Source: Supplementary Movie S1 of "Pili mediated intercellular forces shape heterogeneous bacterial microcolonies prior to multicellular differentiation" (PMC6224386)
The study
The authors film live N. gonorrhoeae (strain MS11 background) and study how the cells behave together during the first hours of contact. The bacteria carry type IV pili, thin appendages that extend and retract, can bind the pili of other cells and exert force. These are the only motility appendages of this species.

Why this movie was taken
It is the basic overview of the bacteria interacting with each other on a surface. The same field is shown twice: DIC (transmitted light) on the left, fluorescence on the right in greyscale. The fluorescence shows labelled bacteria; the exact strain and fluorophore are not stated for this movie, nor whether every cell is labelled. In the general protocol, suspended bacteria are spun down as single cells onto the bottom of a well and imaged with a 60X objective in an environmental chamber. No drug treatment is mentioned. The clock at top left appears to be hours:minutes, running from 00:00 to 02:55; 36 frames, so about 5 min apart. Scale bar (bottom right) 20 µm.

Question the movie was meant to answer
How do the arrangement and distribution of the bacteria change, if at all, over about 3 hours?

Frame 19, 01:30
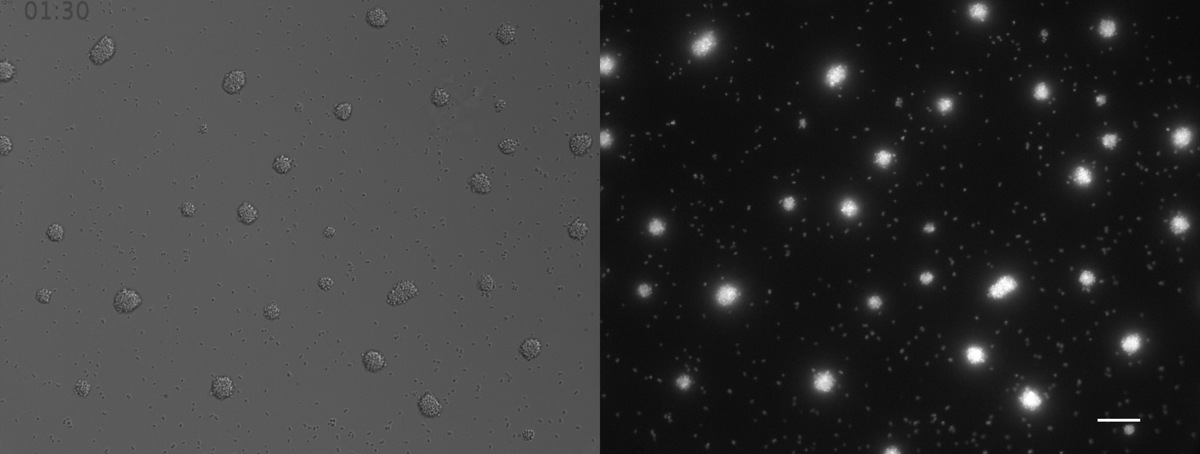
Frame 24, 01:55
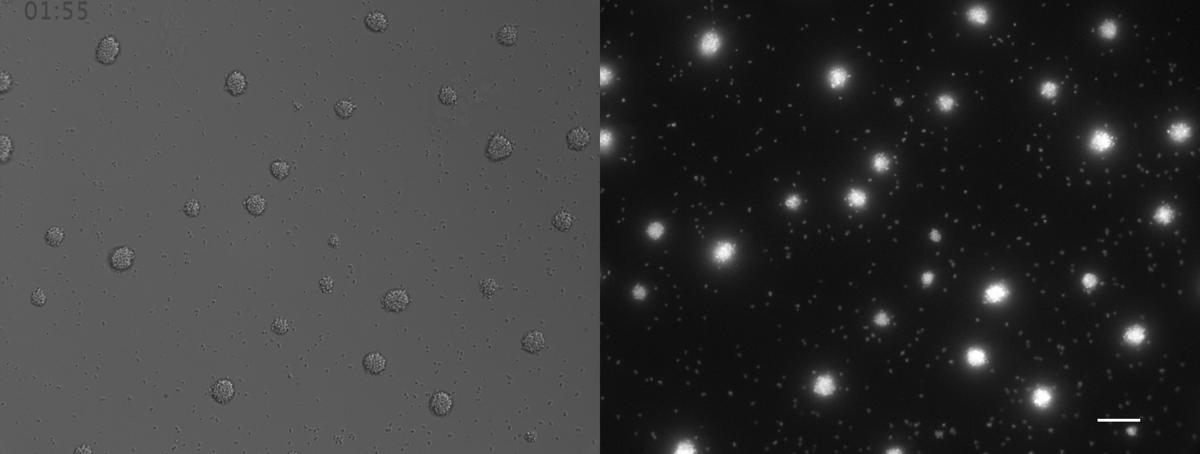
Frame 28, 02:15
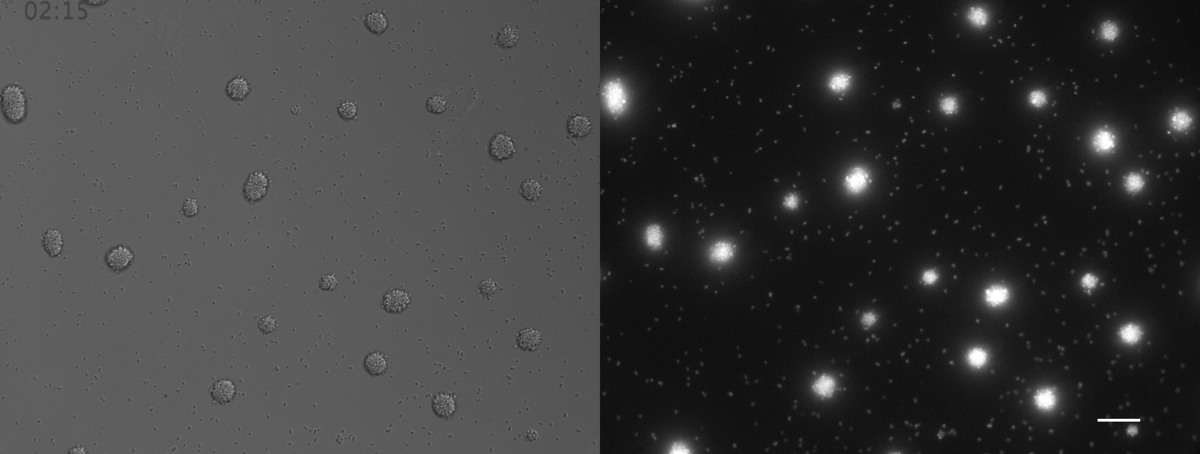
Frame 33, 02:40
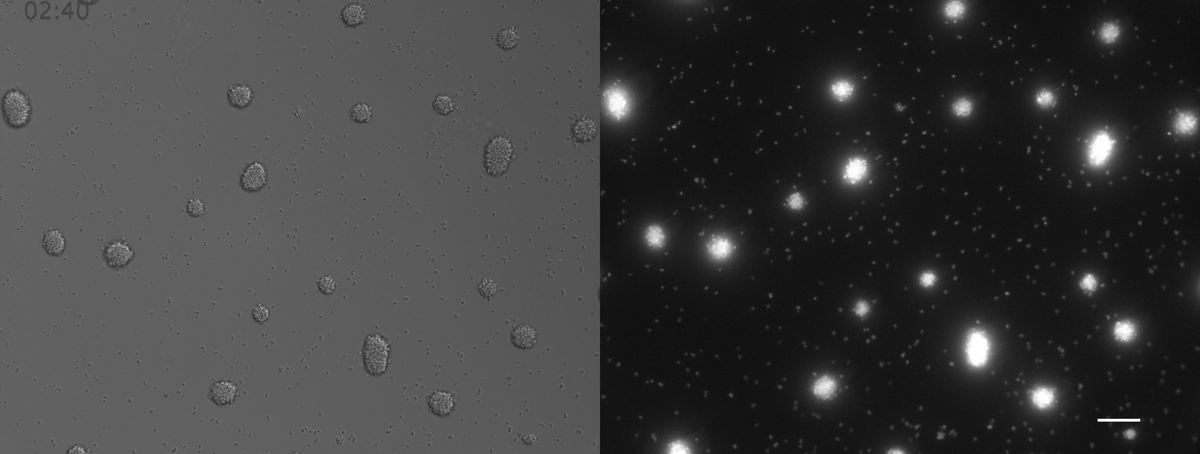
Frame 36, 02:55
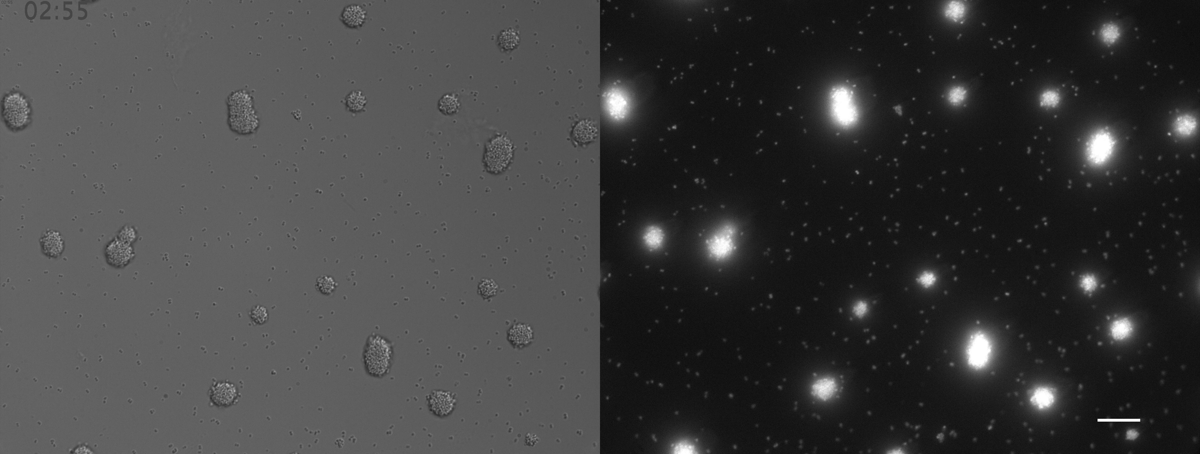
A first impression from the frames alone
Fused microcolonies lose their waist quickly but stay elongated for a long time: two relaxation speeds. Seen: the lower-left pair is two separate round colonies in frame 30 and a smooth capsule with almost no waist in frame 31, yet still clearly elongated in frame 36. The left-edge colony stays oval from frame 25 to the end. Inference: a homogeneous liquid drop should heal its neck faster than it rounds, but so large a difference could also mean that a mobile outer layer of cells fills the neck while a tighter core yields slowly. Established: type IV pilus bonds break and reform, so cells can rearrange. The earlier notes treat rounding as one process. A gradient of cell mobility from rim to centre would explain both speeds and the little mixing reported for the two-colour merger.

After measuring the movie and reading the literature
Merging bacterial clumps fuse quickly, round up slowly
When two clumps of gonorrhoea bacteria touch, the gap between them fills within minutes while the larger joined clumps stay oval for half an hour, a difference the source paper already measures and attributes to mobile outer cells around a sluggish core.

The observation is real for the two colonies named. In frame 30 each pair is apart; in frame 31, five minutes later, each is one body. In the lower pair the waist is already 98% of the lobe width, yet 25 minutes later the axis ratio has fallen only from 1.59 to 1.40; the right-hand pair behaves alike. Fluorescence and three thresholds agree; unfused colonies sit at 1.08-1.14. The left-edge comparison is weak because it touches the image edge.

The generalisation needs narrowing. Among 11 fusions that could be followed for at least four frames, the waist was gone or nearly gone on the first joined frame in 11, but only 7 were still clearly oval 15 minutes later; 4 had largely rounded. Larger colonies stayed oval longer, but that trend leans on the two largest, which are also among the latest. Movie S2, one merger at 30 s per frame, shows axis ratio 1.55 on joining, 1.40 at 8 min and about 1.30 at 33 min, with a flat colour border.

Are two speeds needed? The shape argument fails: a textbook viscous drop also loses its waist at an axis ratio of about 1.4-1.5. Timing is more telling. Eight of 11 fusions rounded more slowly than a drop that formed its neck so fast; three are compatible. The calculation is two-dimensional and assumes passive point contact, whereas pili pull the colonies together, so it rejects a passive drop for those eight and does not prove layering.

The layered cause was not tested during any fusion, here or in the passages I read. It rests on the paper's depth measurement, in which cells diffuse in the outermost layer and hardly at all 2 µm deeper, and on Movie S3. A uniform colony with forced pull-in remains possible.

None of this is new. The paper reports three merger regimes, fits bridge height and axis ratio separately (Fig 2b), and proposes a motile envelope filling the contact line against a less motile core. An earlier simulation paper from the group contrasts two regimes with liquid drops and gives a size scaling (PMC8132470). Figs 1-5 were opened; supplementary plots S1, S2 and S4 could not be displayed, only their legends. The first reader rediscovered the paper's result.

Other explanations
1. Passive single-viscosity drop, all sizes: about 5%. For: the waist-versus-elongation path matches, and 3 of 11 fusions are compatible in time. Against: 8 of 11 are too slow, and S2 has AR 1.55 at its first joined frame, 1.40 at 8 min, 1.30 at 33 min. The theory is two-dimensional, for equal partners and point contact.
2. Active pilus pull-in, then uniform slow viscous rounding, without layering: about 20%. For: the paper's first phase lasts seconds, which alone could cause the timing mismatch, and my test cannot separate it from layering. Against: the measured depth-dependent mobility, though that was not measured during fusion.
3. Size- or age-dependent stiffening or a yield stress: may coexist with 1 or 2. For: larger, later fusions stay oval longer. Against: the correlation weakens without A and B.
4. Surface adhesion or tugging by neighbours: about 5%, untested.
5. Segmentation, growth, saturation or focus artefact: under 1% for A and B (two channels, three thresholds).

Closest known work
PMC6224386 (source, opened): same observation, same two measurements, same explanation.
PMC8132470 (opened in part): simulated coalescence, bridge and axis ratio separately; 'two-component' colony; relaxation time scales with radius squared; states that liquid drops close and round within similar times but gonococcal colonies show two regimes. Also says weak pilus bonds remove the two time scales. Differs in being simulation. It already covers the size trend I saw.
PMC4565587 (opened in part): merged colonies finally tend to a nearly spherical shape; no separate rates in the passages read.
PMC4625442 (opened in part): cites fusing gonococcal colonies that rapidly become spheres as liquid drops do, in line with the 4 of 11 fast cases; pilT mutant clusters do not round up.
Left as new: nothing of substance.

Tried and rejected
Waist-versus-elongation shape as evidence for two layers: rejected, a one-viscosity drop follows nearly the same path. A general claim that fused colonies stay oval for long: narrowed, 4 of 11 do not. The Hopper timing was checked under two elliptic-integral conventions; they differ by under 6%. Colony C as a clean comparison: rejected, image edge. S2 final-frame AR 1.47: set aside, the red channel fades and the contour loses part of the body. Five of 16 candidate fusions were excluded: three with first AR below 1.3 (possibly fast rounding or false detections, so the 7 of 11 may be an overestimate) and two with one frame. Three events are compatible with a simple drop (two at frames 12 and 20, one at 18). A firm size law: not claimed.

